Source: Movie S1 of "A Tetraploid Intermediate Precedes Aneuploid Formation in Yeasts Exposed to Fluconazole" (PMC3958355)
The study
The authors expose the normally diploid, budding fungal pathogen Candida albicans to the antifungal fluconazole, which blocks ergosterol synthesis and stops growth rather than killing. They use flow cytometry and fluorescence microscopy to follow cell shape, cell division and DNA content during exposure.

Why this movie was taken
It belongs to the part describing the unusually large cells found in drug-treated cultures, and accompanies a figure panel on them. Green is Nop1-GFP, a nucleolar protein, so it marks nucleoli; these also carry the rDNA on chromosome R. Grey is the transmitted-light image of the cell. Single panel, no printed clock or scale bar. The caption does not state the treatment, but the text places this cell in fluconazole (10 µg/ml in the time-lapse work). The general methods give a microfluidic chamber, a 100× objective, five z-planes 0.5 µm apart and an image every 5 min; the interval and time in drug for this clip are not stated.

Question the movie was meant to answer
What do a large cell of this kind and its nucleoli do over time?

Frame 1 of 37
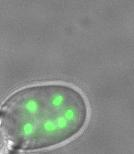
This is a single large Candida albicans cell that has accumulated about six nucleoli, where an unbudded yeast cell normally has one. Nop1 is the rRNA-processing protein that marks the nucleolus, which assembles on the rDNA of chromosome R. In a normal cycle the cell grows one bud, and closed mitosis draws the nucleus, with its nucleolus, through the bud neck. Septation then leaves one nucleus in each cell, so nucleolar number stays matched to cell number.

Fluconazole blocks Erg11, depleting ergosterol and building up abnormal sterols in the membrane. Growth and budding slow as a result, and if nuclear cycles continue while budding or separation fails, nuclei would pile up in one cytoplasm. This cell fits that history, though the movie starts too late to show it. Its nucleoli are compact and scattered, with three lined up close together toward the rounded free end. The wide spacing suggests several nuclei, but Nop1 does not outline nuclear envelopes, so one large nucleus with a fragmented nucleolus remains possible, and nucleolar number is not a direct count of ploidy.

The wall is smooth, with no bud on the exposed surface; the opposite end abuts other material and is partly out of view. The test now is whether this cell can still bud, and how it partitions its nucleoli if it does.

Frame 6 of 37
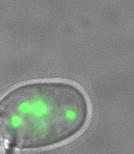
The cell is moving its nucleoli around within a shared cytoplasm, still without making a bud. The six Nop1-marked bodies first drew together toward the cell centre. They then separated, leaving one alone near the rounded free end while most of the rest crowded toward the attached end. These largely independent movements favour several nuclei over one nucleus with a fragmented nucleolus, without proving it. Cytoplasmic microtubules pulled by dynein probably drive them, as in other budding yeasts; the lone nucleolus could also have been carried away by an elongating mitotic spindle, but nothing here marks spindles or DNA.

Only about four compact bodies are now distinct, two of them touching, with a faint haze of Nop1 nearby. One central body has become much larger than the others, about twice the area of its neighbours, where the original six were fairly alike. Two nucleoli may have merged there, with or without fusion of their nuclei, or they may simply lie one above the other. The rest of the apparent drop need not mean loss: nucleoli can leave focus, and mitotic reorganisation could also change their shape. The exposed wall stays smooth, so no daughter compartment is visible to receive a nucleus.

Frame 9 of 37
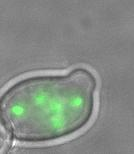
The multinucleolated cell is now budding, so it can still polarise growth. The wall beside the rounded free end was smooth, then swelled slightly, then pushed out as a dome whose base is already pinching in. In budding yeasts, this starts when active Cdc42 gathers at one cortical site, directing actin cables and secretory vesicles there to deliver membrane and wall enzymes. Only one bud is visible, which suggests that a single polarity site won out despite the many nucleoli.

No nucleolus has entered the bud. The one at the free end has moved closer to its base, perhaps pulled by microtubules toward the new growth site, but that shift is small. Five Nop1 bodies are now distinguishable: the earlier haze sharpened into a fifth, so the apparent drop to four was at least partly a matter of focus. The three central nucleoli now look dim and spread while the outer two stay compact; a different depth explains this most simply, though mitotic reorganisation remains possible.

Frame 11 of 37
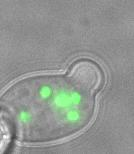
The cell is enlarging its bud and has most of its nucleoli gathered in the half of the mother nearest it, so several nuclei may be competing for one neck. The bud has grown from a shallow dome to a nearly round compartment with a clear shoulder on each side, where septins would be expected to hold the neck. That neck is still broad, yet no Nop1 signal has crossed it.

A large body now touches a smaller nucleolus just below the neck, with another close beside them, while one stays back at the attached end. In other budding yeasts, cytoplasmic microtubules captured by bud-directed cues bring the nucleus to the neck before division; the same pull probably acts here, reaching some nuclei more than others. Five bodies are distinct, but the large one could be two overlapping, keeping the original six.

All are compact again with the cell back in focus, which weakens the earlier suggestion of mitotic reorganisation.

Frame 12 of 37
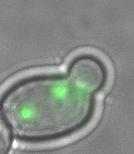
The cell may be starting to bring a nucleus to the bud. A faint, spread patch of Nop1 now lies across the neck and reaches the base of the bud, where there was no signal before. One compact nucleolus sits just inside the mother's shoulder and another remains near the attached end; the other bodies that had clustered below the neck are no longer distinct.

Two explanations fit. Those nucleoli may have moved out of the sharp plane, and the focus has clearly shifted, since the wall's outline is much thicker. Or one or more nuclei may be entering mitosis, with the nucleolus stretched as the rDNA, typically among the last regions to separate in budding yeast, is drawn through the neck. That two nucleoli stay compact would then mean the nuclei are not all in step, but depth could produce the same contrast. Missing bodies are therefore not evidence of loss, and the bud has not yet clearly received a nucleolus. Its apparent enlargement is too small to separate from defocus.

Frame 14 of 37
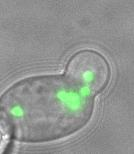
The cell has now moved a nucleolus, and presumably the nucleus holding it, into the bud, and a second is following. The faint patch at the neck resolved into one compact Nop1 body inside the bud's base, which then moved slightly deeper. Next a second body took up position in the neck. It probably came from the near side of the mother's cluster, where a separate body disappeared at the same time, leaving the rest massed just behind.

With one more body still at the attached end, the total remains about five or six. That favours transport of existing nuclei over mitosis, but the massed bodies cannot be counted well enough to exclude division. Cytoplasmic microtubules pulled from the bud cortex are the likely motor, and the broad neck may let more than one nucleus pass.

The cluster's return shows the bodies missing earlier were out of focus, which weakens my suggestion of a nucleolus stretched in mitosis. The faint signal linking the bud and neck bodies could be blur.

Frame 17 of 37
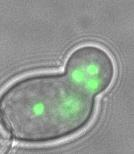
The cell has now passed three nucleoli into the bud, presumably each with its own nucleus, and they entered one after another. The first moved deeper, the second cleared the neck, and then the smaller member of the mother's cluster split off, travelled to the opposite shoulder and crossed. As the bud gained bodies the mother lost them, and the total stayed near five. This strengthens the case for transport of existing nuclei, since mitosis across the neck should leave a sister nucleolus behind each time.

The nucleolus near the attached end is also advancing toward the neck, most in the latest step, so the pull probably spans the whole mother. Dynein on cytoplasmic microtubules anchored in the bud remains the likely motor.

The large nucleolus left below the neck looked round and compact, then became a faint haze. The focus changed too, so depth is the simplest explanation; mitotic reorganisation is possible. The bud has enlarged modestly, its neck still broad and open.

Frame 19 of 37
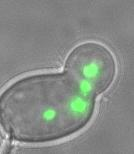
The cell is drawing its remaining mother nucleoli toward the neck, but movement there is not strictly one-way. The nucleolus from the attached end advanced steadily toward the bud, as expected if microtubules are still pulling its nucleus forward. The second nucleolus to cross, however, slid back from the bud's base into the neck, so my count of three passed into the bud was not yet a settled partition. Opposing pulls from mother and bud cortex, or crowding among nuclei, could cause this; in S. cerevisiae, dynein can make a spindle oscillate through the neck before anaphase (PMC6080947).

The large mother nucleolus sharpened from haze to a compact body just below the neck, which favours depth over mitotic reorganisation. The first and third nucleoli to cross came into contact deeper in the bud and now appear as one larger body; overlap along the line of sight is the simplest reading, though their nucleoli could have fused. A tiny Nop1 speck beside the neck body might be a trailing strand, but it does not show a dividing nucleus. The neck remains open, and the bud keeps lengthening slowly.

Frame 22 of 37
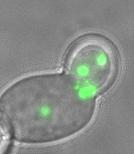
The cell is drawing its largest mother nucleolus, and probably a large nucleus with it, into the neck, while the one behind has stopped following. The large body now straddles the neck, irregular and possibly two-lobed. The last mother nucleolus fell back and recovered only part of that distance, so my picture of a pull spanning the whole mother was too simple; microtubules probably engage each nucleus separately.

The smaller body that had slid into the neck moved back into the bud, so its retreat was temporary. Small Nop1 specks stay around the bud-facing side of the large body, so the earlier speck probably belonged to it rather than trailing from the smaller one. They could be nucleolar fragments in an oversized nucleus or rDNA starting to rearrange for mitosis; without a DNA or spindle marker, neither is settled.

The bud now holds two distinct, separated nucleoli. A third may be out of focus, hidden by overlap, or one lobe of the neck body, so neither fusion nor loss is shown.

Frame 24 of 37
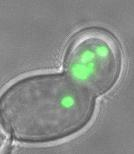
The cell has drawn its largest nucleolus through the neck, so most of the visible Nop1 now lies in the bud. This body straddled the neck, then shifted across it and into the bud's base, with a small lobe still attached on its bud-facing side. No matching nucleolus was left behind in the mother, which again favours movement of an existing nucleus, or two close together, over mitosis through the neck.

The last visible mother nucleolus has resumed its advance, in two successive steps, and now lies just behind the neck; my note that it had stopped following described only a pause. Microtubule capture that is lost and regained, with dynein pulling from the bud cortex, would explain this, but microtubules are not labelled. If it also crosses, the mother could be left without a nucleus.

The small specks now appear gathered into or against the large body, so nucleolar lobes rearranging is plausible, though overlap remains possible. The bud has lengthened modestly beyond a still-open neck, suggesting continued growth.

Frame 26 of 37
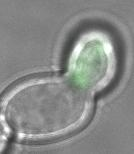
The cell has brought its last visible mother nucleolus to the neck, so the mother may now hold no nucleus. That body crossed from just behind the neck to its far shoulder in a single step, faster than its earlier halting advance, as expected if microtubules re-engaged its nucleus and dynein pulled from the bud cortex. The larger nucleolus stayed in the bud's base while the two leading ones came together deeper in the bud.

All the Nop1 signal then became a faint haze filling the bud and neck, strongest at the bud's base. The wall's thick halo shows strong defocus, so this is not evidence that Nop1 dispersed or that the nucleoli fused. The mother shows no comparable haze, which agrees with near-complete transfer, although a faint or deep nucleolus could be missed.

Transfer need not be final: a nucleolus already slipped back once, the neck shows no septum, and a later mitosis could return a nucleus to the mother.

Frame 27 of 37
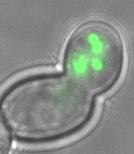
The cell now has most of its nucleoli, and presumably their nuclei, well inside the bud, but the mother may not be empty. With focus restored, Nop1 again forms compact bodies, confirming that the earlier bud-wide haze was not nucleolar dispersal. The two leading nucleoli probably make up the two-lobed body deepest in the bud. The large one stays in the bud's near half, and the separate smaller body beside it could be the lobe it carried before the haze, now apart, or the last nucleolus to reach the neck, carried across.

A faint Nop1 patch now lies in the mother just behind the neck, where nothing was visible before. It is most simply the nucleolus that stood in the neck, slipped back toward the mother and now at another depth, because that keeps the total near five without adding a new body. A nucleolus missed earlier or a nucleus returned by mitosis is also possible, but no stretched nucleolus links the patch to the bud. If it did slip back, the pull into the bud on that nucleus was lost or overcome at the neck, as happened to an earlier one. The neck remains open.

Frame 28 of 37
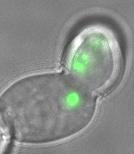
The mother again holds a nucleolus, and presumably a nucleus, so the cell has not emptied itself into its bud. The faint Nop1 patch behind the neck has become a bright, compact body at nearly the same place. It sharpened because focus moved: the mother's wall is now sharp and the bud's thickly haloed, the reverse of before, so the two compartments probably lie at different depths. The body is about as large as the one that stood in the neck three frames earlier and lies close behind that place, so it is most simply the same nucleolus, slipped back. The mother could then have been without a nucleus only briefly; a nucleolus hidden at another depth throughout cannot be excluded.

In the bud, the large nucleolus remains near its base with a small lobe on its deeper side, while the leading pair is only a haze near the tip. The smaller body beside the large one is no longer distinct; it may be out of focus, overlapped, or the lobe itself, so the count of about five cannot be checked here. No stretched Nop1 crosses the open neck, so mitosis between mother and bud is still not shown.

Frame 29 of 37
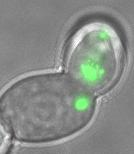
The cell keeps a nucleolus, and presumably a nucleus, on each side of the open neck while those in the bud spread apart. The mother's Nop1 body stays round and compact for a second frame, so it is a persistent nucleolus. It has shifted slightly toward the neck's far shoulder without entering, perhaps because microtubules are swinging its nucleus about rather than pulling it through.

In the bud, the large nucleolus has moved from beside the wall toward the middle, and a small compact body now lies close to the tip. That body is probably one of the leading pair, carried outward by cortical dynein, or simply back in focus. The other may be in the faint haze between.

The large nucleolus looks broader and irregular, with a side lobe and specks. Neighbouring nuclei crowding together would explain this, as would one large nucleus reorganising its rDNA, perhaps for mitosis. Only three bodies are now distinct, but overlap prevents reading this as fusion or loss.

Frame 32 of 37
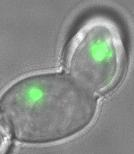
The cell is now separating its nucleoli, and presumably their nuclei, into two well-spaced groups, one deep in the mother and one toward the bud tip. The mother's nucleolus first edged up to the neck, dropped back, then apparently travelled in one fast step to the mother's far half. That body could be a different nucleolus, but none is left near the neck. Over the last two steps the large, lobed bud nucleolus moved tipward.

Opposite movements at about the same time could suggest an elongating anaphase spindle, but a single mitosis across the neck fits poorly. The two bodies were already separate before they moved apart, they differ clearly in size, and no stretched Nop1 links them. In the untreated control, one nucleolus draws out into a long strand across the neck before splitting into two similar ones. Dynein pulling separate nuclei from the mother and bud cortex explains the movements better, although spindles are not labelled.

The small tip nucleolus blurred as the large body approached, then stopped being distinct, so overlap or defocus is more likely than proven fusion. A faint boundary crosses the neck, but without a wall or septin marker it cannot be called a septum.

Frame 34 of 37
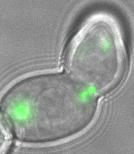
The cell is moving nucleoli, and presumably nuclei, back toward the mother as well as into the bud, so its partition is still unsettled. A small nucleolus, only a faint trace along the bud wall near the neck at first, became compact there. A two-lobed Nop1 body then appeared across the same side of the neck, with one lobe in the mother. It is most simply that nucleolus returning, perhaps with a second; a nucleolus dividing through the neck in mitosis could look the same.

Meanwhile the mother's nucleolus moved steadily to the attached end, as expected if dynein on the mother's cortex is pulling its nucleus. It stays round but looks larger than when it was near the neck; defocus may contribute, or it may be swelling or joined by another. The tip nucleolus shrank and then dimmed as focus shifted, so loss cannot be inferred, though part of it may have moved away.

My two-group reading missed this third nucleolus, which further weakens the case for a single anaphase across the neck. The crossing also argues against a complete septum.

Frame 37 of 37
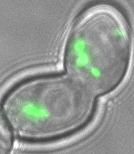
The cell ends the movie still one connected mother and bud, with most of its visible Nop1 again in the bud, and the mother's nucleolus may be entering mitosis. That nucleolus was round, then lengthened in two successive frames until it was about 1.7 times as long as wide. The untreated control's nucleolus passes through similar shapes just before it draws out and splits, so early anaphase is a good reading, though two overlapping nucleoli or pressure from the round organelle beside it, probably a vacuole, could look similar.

The two-lobed body at the neck blurred away. A single compact body then stood in the neck and next lay inside the bud, so the return toward the mother I inferred at frame 34 did not last. The bud also regained a bright two-lobed body along one wall after its Nop1 had nearly faded from view; recovery of the signal points to depth rather than loss. A thin, faint bridge joins that body to the small one, which could be stretched rDNA in a dividing nucleus, or blur between neighbours.

Mitosis in both compartments has a precedent: in binucleate C. albicans int1 sep7 mutants, a whole nucleus enters the bud, then both divide, one on each side (PMC5797091). No completed division is visible here. The count stays near five, so redistribution is better supported than multiplication, and the uneven partition could leave mother and daughter with different chromosome numbers.

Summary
This large *Candida albicans* cell keeps about six nucleoli, presumably in several nuclei, within one cytoplasm and redistributes them through a single bud. Times are frame numbers because the interval is not stated; at the general 5 min interval, the clip would span about 3 h. The unbudded cell moved its nucleoli about, and one body became about twice as large as the rest (frames 1–6). It then raised one bud by frame 9. Nucleoli gathered behind the broad neck (frame 11) and entered the small bud one after another (frames 13–17). One slipped back temporarily (frame 19), and the largest crossed during frames 22–24. No nucleolus was visible in the mother at frames 25–26, but one was there by frame 28, probably slipped back from the neck; the mother's nucleolus later lay at the attached end (frames 32–34). The cell ended as a connected mother and large bud, most Nop1 in the bud and the mother's nucleolus lengthening (frames 36–37). Dynein pulling cytoplasmic microtubules probably drives the nuclei, as in other budding yeasts; neither is labelled here.

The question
The movie answers the question partly. It clearly shows that a large cell with many nucleoli can still bud (frames 7–12), send several nucleoli into that one bud (frames 13–24) and keep Nop1 in both compartments (frames 28–37). The untreated control does otherwise: its single nucleolus stays in the mother until the bud is nearly mother-sized, then stretches through the neck and splits into two similar ones. Here compact bodies entered a much smaller bud with no sister left behind, so whole nuclei probably moved. The split is uneven and unsettled, with movement in both directions (frames 19, 25–28 and 34–37), and no separation is seen. Visible bodies went from about six to about five, so redistribution is better supported than multiplication. Overlap and focus prevent exact counts, and mitosis or fusion cannot be excluded. The movie does not show how the cell became large, its DNA content, or whether its progeny become aneuploid.

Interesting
First, nucleoli shuttle at the neck: one slipped back and returned (frames 19–22), and another probably fell back from the neck into the mother (frames 25–28). Opposing cortical pulls without a closed septum could explain this. I am fairly confident of the first movement, less of the second, and not of the mechanism. Labelling tubulin, septins and the nuclear envelope, and deleting dynein, would test it.

Second, one oversized nucleolus appeared as the six became about five (frames 5–6) and remained recognisable as one body until about frame 32, with lobes and nearby specks (frames 20–31). Such lasting integrity makes chance overlap less likely than merged nucleoli or a polyploid or fused nucleus. Small Nop1 specks in *C. albicans* hyphae have been proposed to be extrachromosomal rDNA (PMC4767323). Confidence is moderate that it is one body and low on its ploidy; histone and nuclear-envelope markers with denser z-stacks would distinguish these.

Third, the mother's nucleolus lengthens over the last two frames, much as the control's does just before splitting, while bodies in the bud are joined by a faint bridge (frame 37). Whole nuclei moving first and then dividing in each compartment has been seen in a *C. albicans* septin–anillin mutant (PMC5797091). Confidence is moderate for the mother and low for the bud, since no division finishes; longer imaging with spindle and rDNA markers would show whether nuclei divide, and in step.

